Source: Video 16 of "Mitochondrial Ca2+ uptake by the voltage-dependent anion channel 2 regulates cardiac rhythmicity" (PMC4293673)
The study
The authors work with the zebrafish mutant tremblor (tre), which lacks a cardiac-specific sodium-calcium exchanger (NCX1h) and so has defective calcium extrusion from heart muscle cells. They test how a synthetic compound, efsevin, and proteins of mitochondrial calcium uptake, including the outer-membrane channel VDAC2, bear on heart contraction.

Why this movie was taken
It belongs to a set of heart movies combining tre, VDAC2 knockdown and efsevin. It shows the heart of a living tre mutant embryo at 2 days post fertilisation, injected at the one-cell stage with a morpholino against VDAC2. The caption implies, but does not say outright, that this embryo was treated with efsevin; the dose is not given. Single panel, apparently transmitted light, with no evident fluorescent marker; movement is read directly from the tissue. No clock or scale bar is visible in the frames supplied, and the frame interval and scale are not stated for this movie.

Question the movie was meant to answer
How does the heart of a tre embryo move when VDAC2 is knocked down and efsevin is given?

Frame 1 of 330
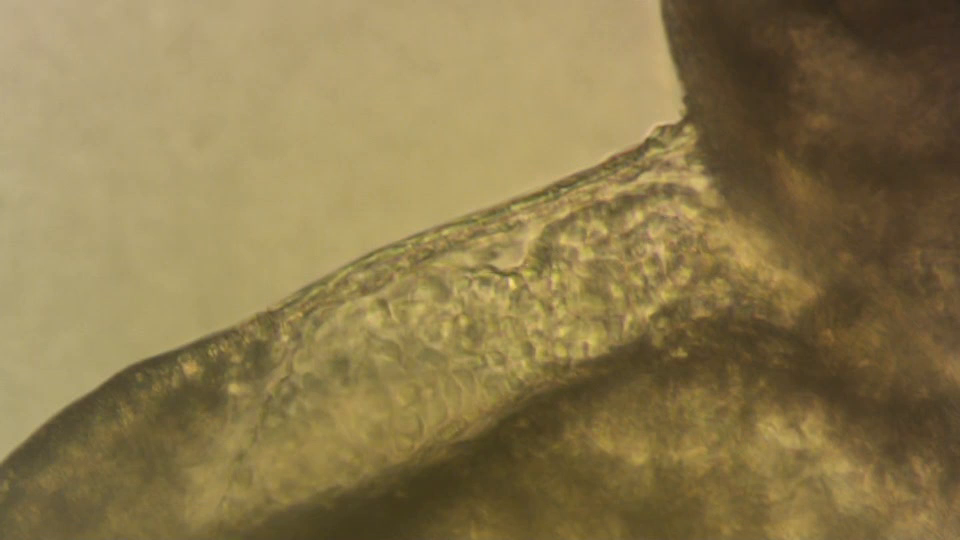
The heart of this two-day embryo lies beneath the thin body wall, between the thick, opaque tissues that are probably head and yolk. At this age a zebrafish heart has an atrium and a ventricle, each a layer of myocardium lined by endocardium. Normally, each action potential lets calcium into the cardiomyocytes and triggers more from the sarcoplasmic reticulum. The filaments shorten, then SERCA and the exchanger NCX1h clear the calcium so the wall relaxes and the next wave can pass in order from atrium to ventricle.

The tre mutation removes NCX1h, and in other work such hearts quiver locally instead of beating as a unit, as cells handle calcium out of step. Efsevin is thought to help by promoting mitochondrial calcium uptake, with VDAC2 as a candidate route across the outer membrane. Knocking down VDAC2 asks whether the drug can still act without it; coordinated beats would argue against that dependence.

The region under the body wall is packed with rounded, cobbled profiles, either wall cells or blood cells held in the lumen; without a label I can't separate them, nor place the chamber boundary confidently. One frame cannot show whether the myocardium is contracting, quivering or still.

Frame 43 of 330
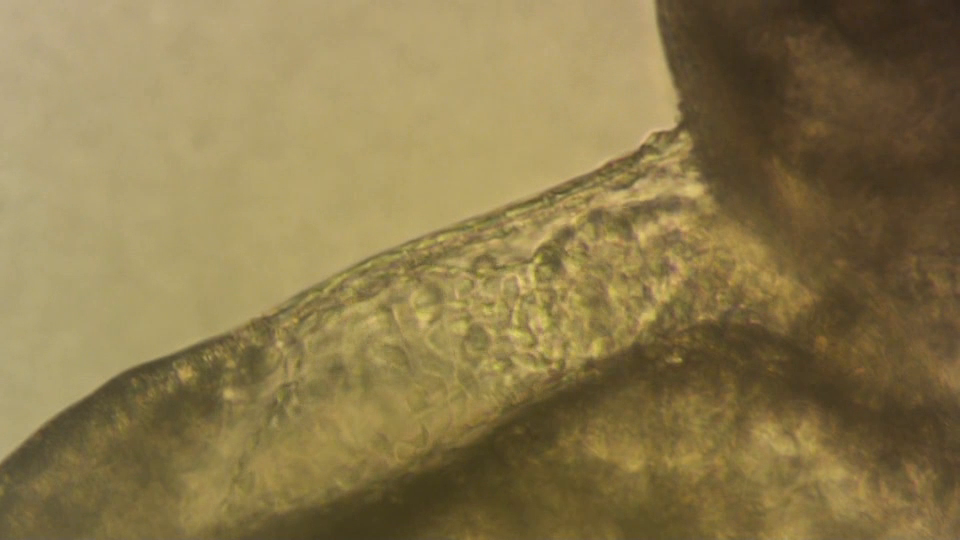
The heart makes one broad movement that runs from the yolk side toward the head. At frame 1 the head-side part is wide, with a clear notch under the body wall where it meets the yolk-side tissue. From about frame 5 to 18 the yolk-side tissue and this junction swing together toward the yolk, fastest near frame 11. The head-side wall still bulges outward until about frame 13, then snaps inward, fastest near frame 18, and the border becomes the compact curve seen at frame 22. The wall travels roughly a tenth of that part's depth and stays drawn in through frame 43, while from about frame 32 the junction swings back headward and the texture there evens out.

Cytosolic calcium has probably risen across many cardiomyocytes of the head-side part at nearly the same time, because its wall moves as a sheet within a few frames. The late bulge fits blood being pushed in from the yolk side just before that wall shortens, as an atrium fills a ventricle. The wall's long stay inward may mean slow calcium clearance without NCX1h, or simply slow refilling.

Body wall and yolk only drift slowly, so the movement belongs to the heart. One such event is closer to a beat than to scattered quivering, but its recurrence and the drug's effect cannot be judged yet.

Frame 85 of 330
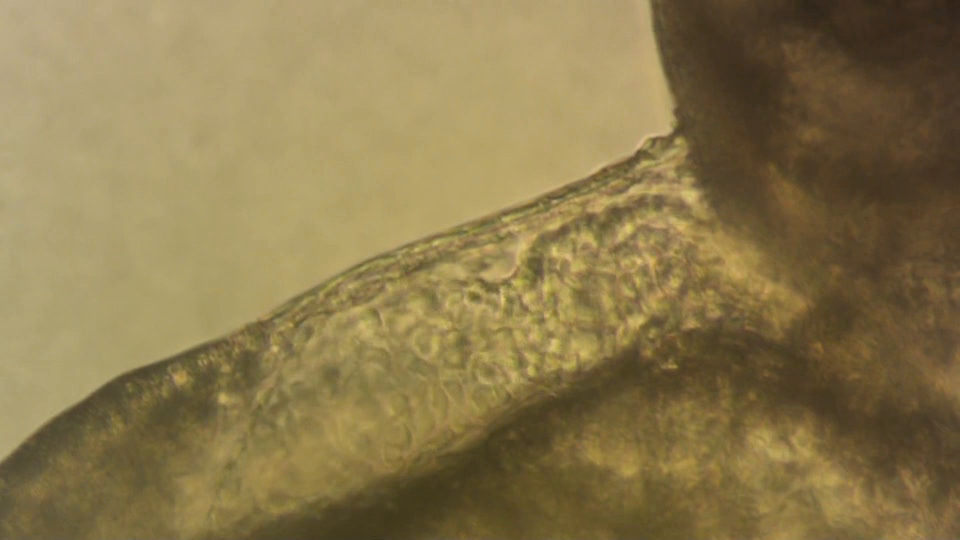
The heart relaxes and refills through most of this interval, and then its yolk-side part draws in. The head-side wall creeps back toward the body wall from frame 43 to 85, so this part is widening rather than contracting, while the junction finishes its return toward the head by about frame 60. From about frame 75 the yolk-side surface sinks away from the body wall and the rounded outlines at the junction compress into finer cobbling. By frame 85 a clear notch has opened there, and the head-side part stands out as a tall arch because it is fuller.

The slow widening fits falling cytosolic calcium and passive filling, so some calcium must be leaving the cytosol without NCX1h, probably through SERCA. The quicker yolk-side step probably reports a new calcium rise shared by many cells there, pushing blood headward; tissue turning through focus could exaggerate it.

Widening on one side as the other narrows is what an atrium emptying into a ventricle would look like, though chamber identity is inferred from position. A quiet filling spell followed by a brief shared step fits continuous independent quivering poorly. Whether the head-side part answers with its own contraction is not yet shown.

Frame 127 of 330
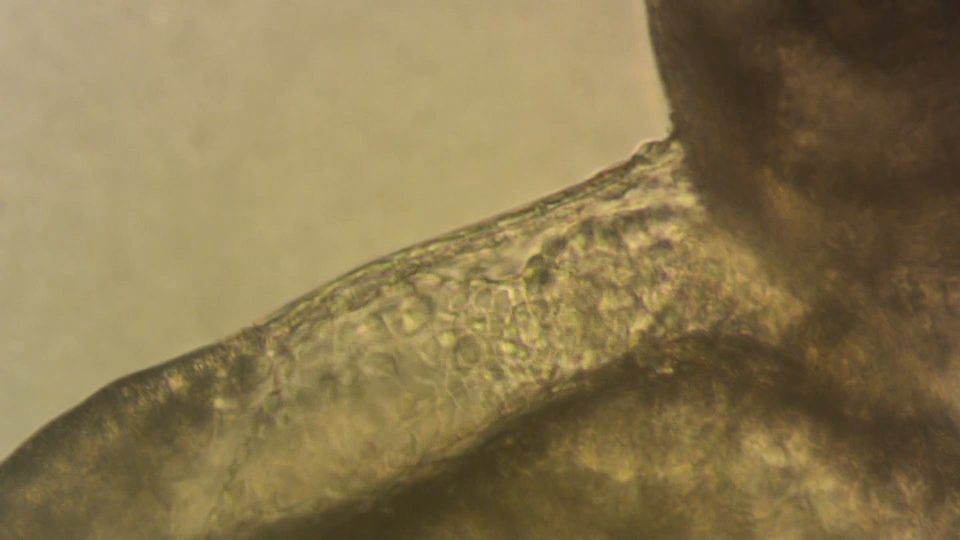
The head-side part now contracts, completing a sequence that began with the yolk-side step. From about frame 88 to 103 the junction and adjoining yolk-side tissue swing toward the yolk, fastest near frame 97, while the head-side wall is still at its fullest. The wall then snaps inward between about frames 100 and 110, leaving clear space beneath the body wall and a dark curved fold at the junction. This comes about 85 frames after the snap near frame 18, and the same folds and outlines return.

Calcium has probably risen across the head-side myocardium a little after the yolk-side tissue, which is the order expected if activation passes from atrium to ventricle. In other zebrafish embryos the action potential starts in the atrium, crosses the junction slowly and then spans the ventricle quickly [PMC4161048]. No voltage or calcium is measured here.

From about frame 118 the junction swings back headward while the head-side wall remains drawn in. By frame 127 the yolk-side surface again lies close to the body wall and distinct rounded profiles fill that region. The yolk-side part is therefore probably refilling while the head-side part is still shortened or only starting to relax. Two matching cycles favour a repeated beat over local quivering, although two cannot establish a steady rhythm.

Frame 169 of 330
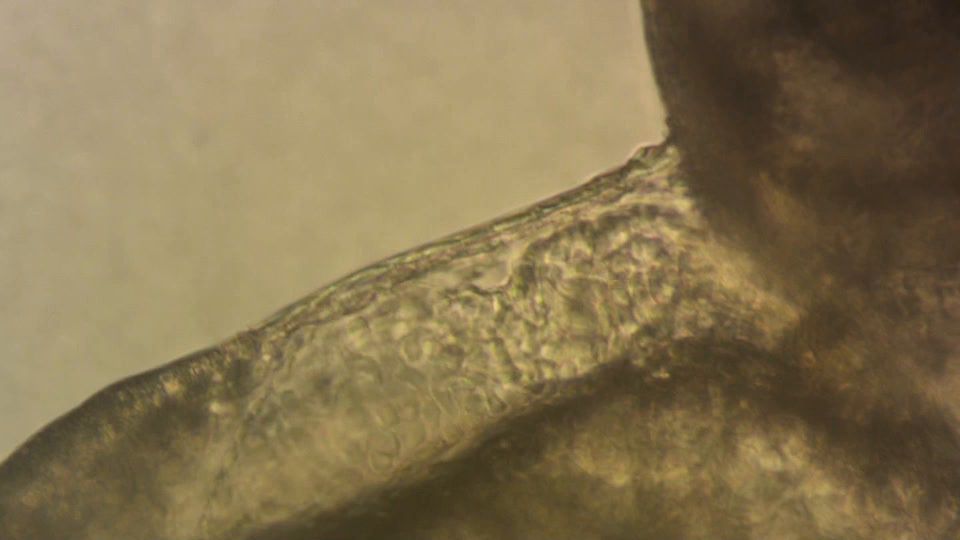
The heart passes through another filling phase, and near its end the yolk-side part draws in again. From frame 127 to about 160 the head-side wall creeps toward the body wall, while the junction settles back headward by about frame 140 and the rounded profiles beside it rearrange gradually. From about frame 160 to 169 the yolk-side surface sinks from the body wall, the notch reopens and the head-side part swells a little faster into a rounded arch. Its outline at frame 169 closely matches that at frame 85.

Low cytosolic calcium with slow passive filling, then a calcium rise shared by many yolk-side cells, would explain this time course. The head-side arch is probably stretched by incoming blood at this moment, so it marks filling rather than shortening. The rounded profiles beside the junction give way to curved, stretched outlines in the same short step, which fits the wall there being folded as that part narrows.

The yolk-side step returns about 84 frames after the one that ended near frame 85, so activation is not visibly skipping. The tre heart would be expected to lack this kind of shared timing, but how far efsevin explains it cannot be read from one embryo.

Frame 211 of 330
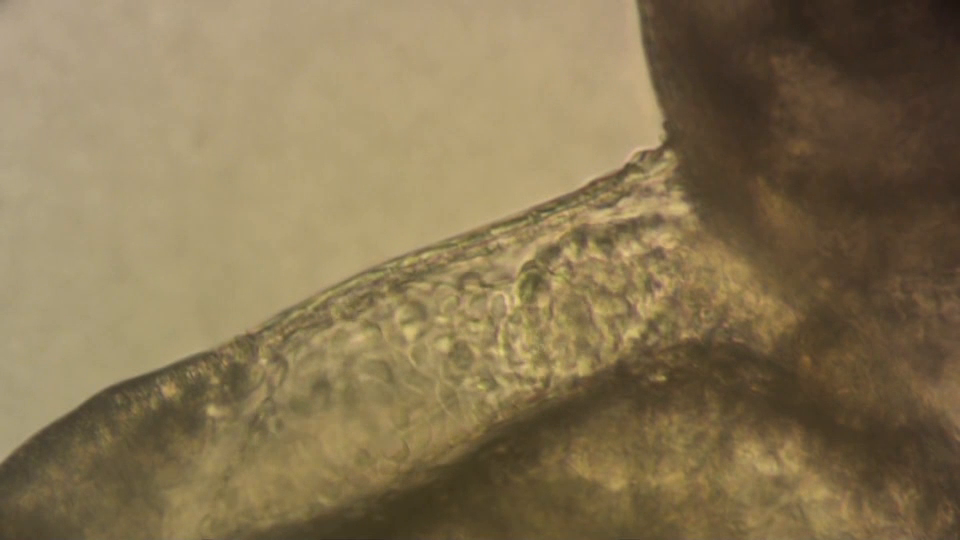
The head-side part contracts for a third time and then stays drawn in while the yolk-side part refills. It is still widening at frame 176 and is fullest near frame 181, just as the junction and yolk-side tissue swing toward the yolk. Its wall then moves sharply inward between about frames 183 and 193, clear space opens beneath the body wall, and a curved fold forms at the junction. From about frame 205 the junction swings back headward, and by frame 211 rounded profiles crowd the yolk-side part up to the body wall.

A calcium rise shared across the head-side myocardium is the likely cause, again following the yolk-side step rather than coinciding with it. The fastest inward movement comes about 83 frames after the last one, so the interval is nearly constant and suggests one pacemaker driving both parts.

The inward move takes about ten frames, whereas the wall has barely moved back out by frame 211. Slow calcium clearance without NCX1h could prolong shortening, but a relaxed wall that has not yet been refilled would look the same. The two parts change in opposite senses, as chambers exchanging blood would, although the blood itself is not clearly followed here.

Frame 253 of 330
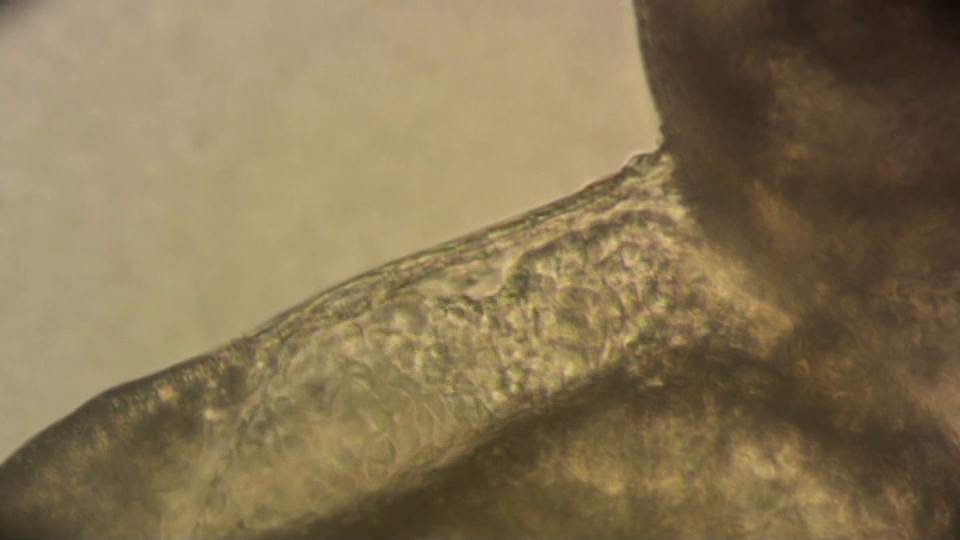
The head-side part slowly refills, and then the yolk-side part draws in. The junction swings headward until about frame 225, and the head-side wall creeps outward toward the body wall, slowly at first and faster from about frame 235 to 253. This fits falling cytosolic calcium and passive lengthening, even without NCX1h, though no calcium is measured here.

From about frame 240 the yolk-side surface sinks from the body wall. By frame 253 the clear notch has reopened, and the large rounded profiles beside it have been replaced by finer cobbling that continues across the junction. The yolk-side chamber is therefore probably shortening and pushing blood headward, since the head-side part swells at the same time. Tissue turning through focus could add to the change in texture but would not by itself explain opposite movements of the two surfaces.

This is the same arrangement as at frames 85 and 169, so the step recurs about every 84 frames. Reciprocal movement on a steady rhythm favours chamber-level activity over purely local quivering. It does not show that efsevin is the cause.

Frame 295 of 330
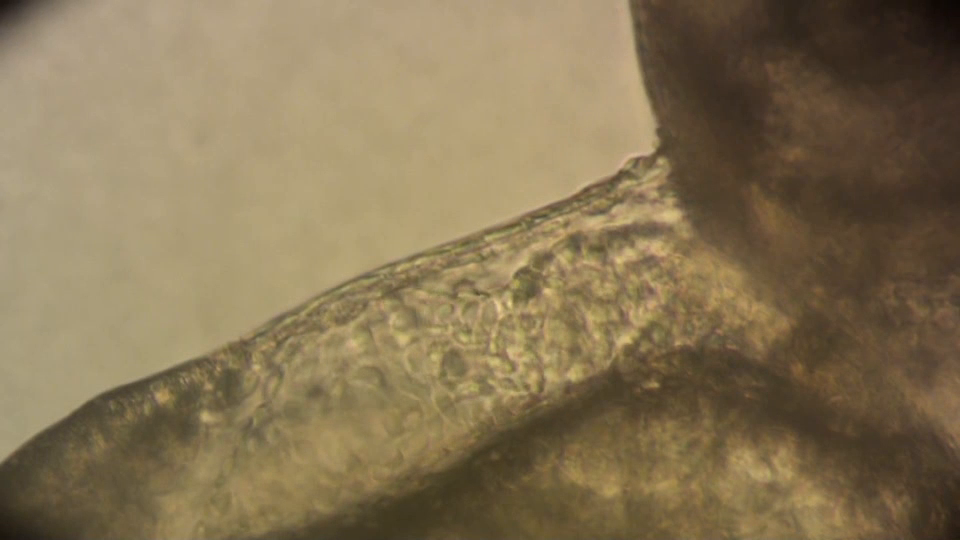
The heart again runs through its ordered sequence: the yolk-side part has drawn in, and now the head-side part contracts. The junction and yolk-side tissue swing toward the yolk from about frame 255, fastest near frame 265, while the head-side wall bulges to its fullest near frame 266. That wall then snaps inward, fastest near frame 272, and forms a compact mass with a fold at the junction. It remains drawn in to frame 295, while from about frame 282 the junction swings back headward and large rounded profiles reappear in the yolk-side part.

This order suggests activation passing from atrium to ventricle, with calcium rising in each in turn, although chamber identity remains inferred. The fastest head-side movements, near frames 18, 103, 186 and 272, are 83 to 86 frames apart, which points to one pacemaker rather than independent cells.

The rounded profiles come back to nearly the same places at the same stage of each cycle. They are therefore mostly cells of the heart wall, or blood cells that are not being carried away; freely flowing blood would not restore the same pattern. Ordered, repeated movement argues against purely local quivering, but this embryo alone doesn't show whether efsevin is responsible or how complete the knockdown is.

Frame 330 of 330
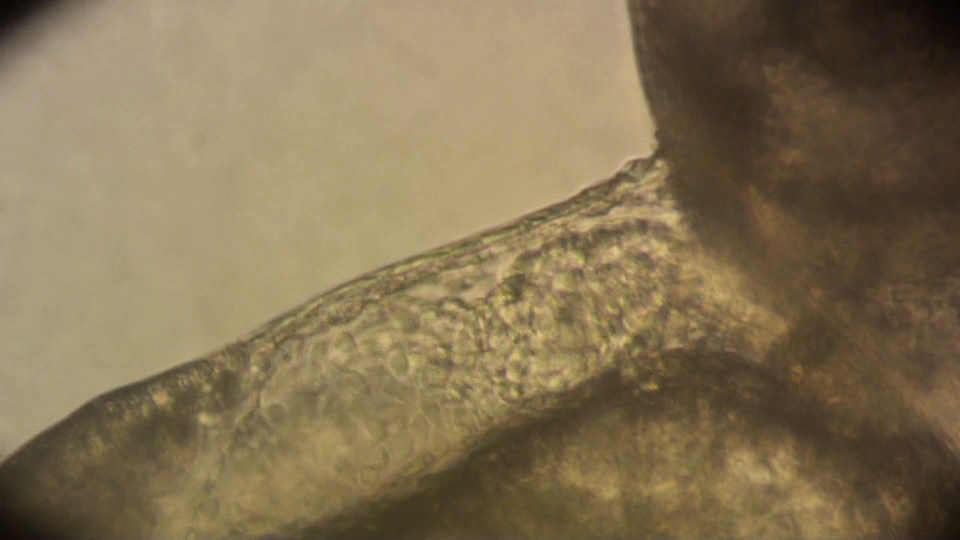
The heart fills slowly through most of this interval, and the yolk-side part then starts to draw in again. From frame 295 to about 315 the head-side wall hardly leaves its drawn-in position while the junction finishes its return toward the head. The wall then creeps outward, and from about frame 320 the tissue around the junction shifts more quickly. By frame 330 the gap beneath the body wall has widened a little and the large profiles are giving way to finer cobbling.

This fits the very start of another yolk-side contraction, with calcium rising together in many cells there, as the head-side part begins to swell. It arrives when the earlier cycles predict, but the movie ends before the yolkward swing and the head-side contraction that followed each previous step.

Four complete head-side contractions at nearly even spacing therefore precede this one. A regular pacemaker rhythm is much more likely than random local quivering, although the rhythm is slow and each wall movement modest. Regular beating alone cannot show that efsevin bypasses VDAC2: knockdown may be incomplete, and some tre embryos may beat in order without any drug.

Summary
In a coordinated heart, each action potential raises calcium throughout a chamber, the filaments shorten together, and SERCA and NCX1h then clear calcium so the wall relaxes. Without NCX1h, tre cardiomyocytes contract spontaneously but fail to coordinate within a chamber [PMC8416314].

This heart instead repeats one ordered cycle about every 84 frames. The yolk-side surface sinks from the body wall and a notch opens (ending near frames 85, 169 and 253) while the head-side part swells. The junction and yolk-side tissue then swing toward the yolk (fastest near frames 11, 97, 181 and 265). The head-side wall snaps inward last (near frames 18, 103, 186 and 272), by roughly a tenth of that part's depth, and stays in while the yolk-side part refills. It then widens slowly. This fits atrium-then-ventricle beating, although chamber identity is inferred from position and no calcium is measured.

The rhythm is slow. A cycle takes about 18 frames in the study's wild-type movie and 67 in its efsevin-treated tre movie; the comparison holds only if playback rates match.

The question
The movie shows a slow, regular and ordered beat, with moderate to high confidence. The spacing of head-side contractions varies only from 83 to 86 frames, and the same wall outlines return each time. The study's tre embryo with VDAC2 knockdown and no stated efsevin shows no comparably repeating cycle. Repetition alone is not proof of rescue, because the movements in the untreated tre movie also recur, about every 30 frames. The stronger evidence here is the order of the two parts and the slow filling between beats.

On its face this looks more like efsevin-treated tre than like a heart in which the drug has failed. A later paper summarises the published result as VDAC2 knockdown abolishing efsevin's rescue [PMC7279994], and this embryo does not illustrate that plainly. It doesn't refute it either: treatment is only implied, knockdown may be partial, and about 14% of uninjected tre embryos establish coordinated contractions at one day in other work [PMC8416314]. Scored groups of embryos with measured VDAC2 protein are needed.

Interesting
1. The head-side contraction follows the start of the yolk-side step by about 26 to 28 frames, a third of the cycle. Slow conduction across the junction in calcium-loaded cells is one guess; slow mechanical emptying is another. I am fairly sure of the delay, not its cause. Voltage and calcium mapping of both chambers at full rate would separate them.

2. The body wall stays close to the heart, whereas the heart in the study's tre movie with VDAC2 knockdown and no stated efsevin lies in a large clear cavity. Better pumping could prevent such oedema, but these are single embryos in different views. Measuring pericardial area from 2 to 4 days in all treatment groups would test it.

3. The rounded profiles return to nearly the same places every cycle, so they are mostly wall cells, or blood cells that go nowhere. Ordered beating therefore need not mean useful flow. gata1:DsRed blood cells beside a labelled myocardium, with particle tracking, would show whether this heart moves blood forward.

